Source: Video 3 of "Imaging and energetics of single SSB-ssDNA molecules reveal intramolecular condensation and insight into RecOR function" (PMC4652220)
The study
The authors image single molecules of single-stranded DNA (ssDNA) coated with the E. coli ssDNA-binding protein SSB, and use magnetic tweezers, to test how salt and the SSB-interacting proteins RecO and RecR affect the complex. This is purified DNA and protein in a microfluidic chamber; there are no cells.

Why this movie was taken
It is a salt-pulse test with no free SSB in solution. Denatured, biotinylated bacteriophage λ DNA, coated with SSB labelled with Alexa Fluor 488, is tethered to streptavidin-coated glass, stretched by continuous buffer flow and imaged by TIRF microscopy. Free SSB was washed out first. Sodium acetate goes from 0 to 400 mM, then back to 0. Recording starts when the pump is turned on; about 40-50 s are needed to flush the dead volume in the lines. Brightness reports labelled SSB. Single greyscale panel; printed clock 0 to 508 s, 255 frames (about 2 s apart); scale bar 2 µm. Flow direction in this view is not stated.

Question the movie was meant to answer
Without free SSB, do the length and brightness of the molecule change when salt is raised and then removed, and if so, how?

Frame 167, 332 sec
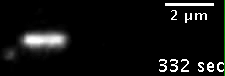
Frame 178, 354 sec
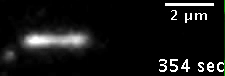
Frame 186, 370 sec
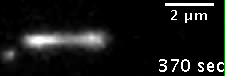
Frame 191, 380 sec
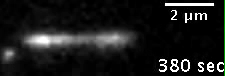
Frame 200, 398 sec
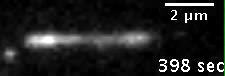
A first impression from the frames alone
Opening starts as a neck in the middle, leaving two dense masses. Frames show the compact body becoming faintly two-lobed around 318-332 s. The dimmer middle then lengthens while both ends stay dense. During compaction the label rose fairly evenly along the strand. Tension should fall steadily from tether to tip, so uniform material should open first next to the tether. Inference: extended and condensed regions coexist, as in a cooperative transition, with the opening site set by heterogeneity or by weaker crosslinks in the middle. This would make condensation and decondensation different pathways.

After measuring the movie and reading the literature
Reopened SSB-DNA strand keeps a dim middle
When one salt-collapsed, protein-coated DNA strand lengthened again, a dim middle appeared between two bright ends and never filled in, so it looks mainly like a lasting uneven coat that shows up once the strand outgrows the microscope's blur, rather than opening that starts in the middle.

Some tests cannot be run here: there is one strand with the 400 mM pulse, no DNA stain and no unsaturated data. The cause of what follows is therefore inferred.

SSB-coated ssDNA folds up when salt rises and lengthens when salt is removed. The first reader saw the folded rod split into two bright masses with a dim neck, and inferred opening from the middle.

The neck is real (1 of 1 strand). It is absent at f156, 0.15 deep at f170 and 0.33 at f186, while strands of matched length on the shortening limb show 0.02 or less up to 60 px. It moves with the strand. The two limbs do differ in profile at equal length, as the reader proposed.

Middle-first opening is weaker. The neck is permanent: about 0.4 deep at 410-508 s, with length near its plateau and almost nothing clipped. A front between closed and open material should vanish once opening ends. And a plain null, the final profile shrunk uniformly and blurred as measured, predicts dips of 0.05, 0.11, 0.18, 0.23 and 0.31 where 0.03, 0.08, 0.15, 0.19 and 0.24 are seen. In f162-182 the middle is not longer than this null allows. A dim middle already present in the rod would become visible as it outgrows the blur.

Why dim? The paper reports about 60% SSB loss, mostly before the neck appears. The middle's share of label falls in all five windows tried, 0.51 to 0.44 in the main one. I infer uneven loss or regrouping of SSB. In the one 100 mM movie no new central neck forms, but its middle share wanders between 0.49 and 0.54, which warns that TIRF height or illumination may contribute.

The null also fails in places. It puts the dip at 0.64, not 0.53. At f191-206 the tether-side part is shorter than predicted (0.154-0.166 against 0.177-0.185 of the span) and the middle longer; both agree again by f210. Local coexistence, or a sticking tether-side segment, is therefore possible for about 30 s, later than the onset the reader described.

Shortening was somewhat distal-heavy, as expected for bridging under a tension gradient, known for flow-stretched dsDNA.

The neck is visible in Figure 2B; the paragraph on this experiment does not mention it. Unsaturated SSB imaging with a DNA marker, in many strands, would decide the cause.

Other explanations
1) True local coexistence of open and condensed parts (about 20% as main cause of the neck; likely a contributor at f187-206). FOR: the tether-side lag and catch-up around f203-210; clipping would shrink, not create, the proximal excess (inference). AGAINST: the neck's early growth fits a fixed profile and the neck never heals. A sticking tether-side segment would look the same. The paper infers equilibrium folding without trapped intermediates, but from tweezers with free SSB present. 2) Remaining SSB gathered into cooperative runs at low salt: a mechanism for the best explanation, not a separate outcome; the paper's introduction cites unlimited cooperativity at low salt. Untested. 3) Middle over-stretched rather than protein-poor (about 10%): final length is about 11% above the start, but bare ssDNA is shorter than SSB-coated ssDNA below about 0.5 pN and the paper likens flow to 0.1-0.5 pN. The same fact also counts against a fully bare middle. 4) TIRF height, focus or illumination (about 10%): the neck moves with the strand, but Video 2 has a fixed bright band and drifting shares. 5) Display clipping alone: rejected, since the dip persists with almost nothing clipped from f208.

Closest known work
Nearest: PMC4652220 (source, opened): same molecule, neck visible in Fig 2B, SSB loss measured only as a total. What is left as new: the profile along the strand, its failure to recover, and the tether-side lag. PMC7897507 (opened, passages): E. coli SSB on long ssDNA sheds excess tetramers when free protein is removed while the rest wrap more; extension only, no map, no salt pulse. PMC4725763 (opened, passages): on flow-stretched dsDNA, bridging proteins compact from the low-tension free end; fits the distal-heavy shortening; no reopening. PMC3912175 (opened, passages): RPA stays on ssDNA without free protein, and bare ssDNA is too compact to stretch by flow; no salt-pulse profile.

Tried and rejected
Clipping, fixed illumination, drift and duplicated frames as sole cause. Neck as a transient stage. Transverse width: 4.5-5.0 px everywhere, blur-limited, uninformative. Rod/spot ratio in the compact stage: unusable, rod clipped and spot partly black-clipped; outside it the ratio falls from about 27 to 14-16, and spot bleaching is unknown. Null with blur 3 px over-predicts early dips (0.15-0.19 at f160); 4.4-5 fits, measured 4.4-4.5. The a check script stopped after f210, so the null was not compared at f214-226. Six literature searches found no paper mapping SSB along ssDNA during decondensation.

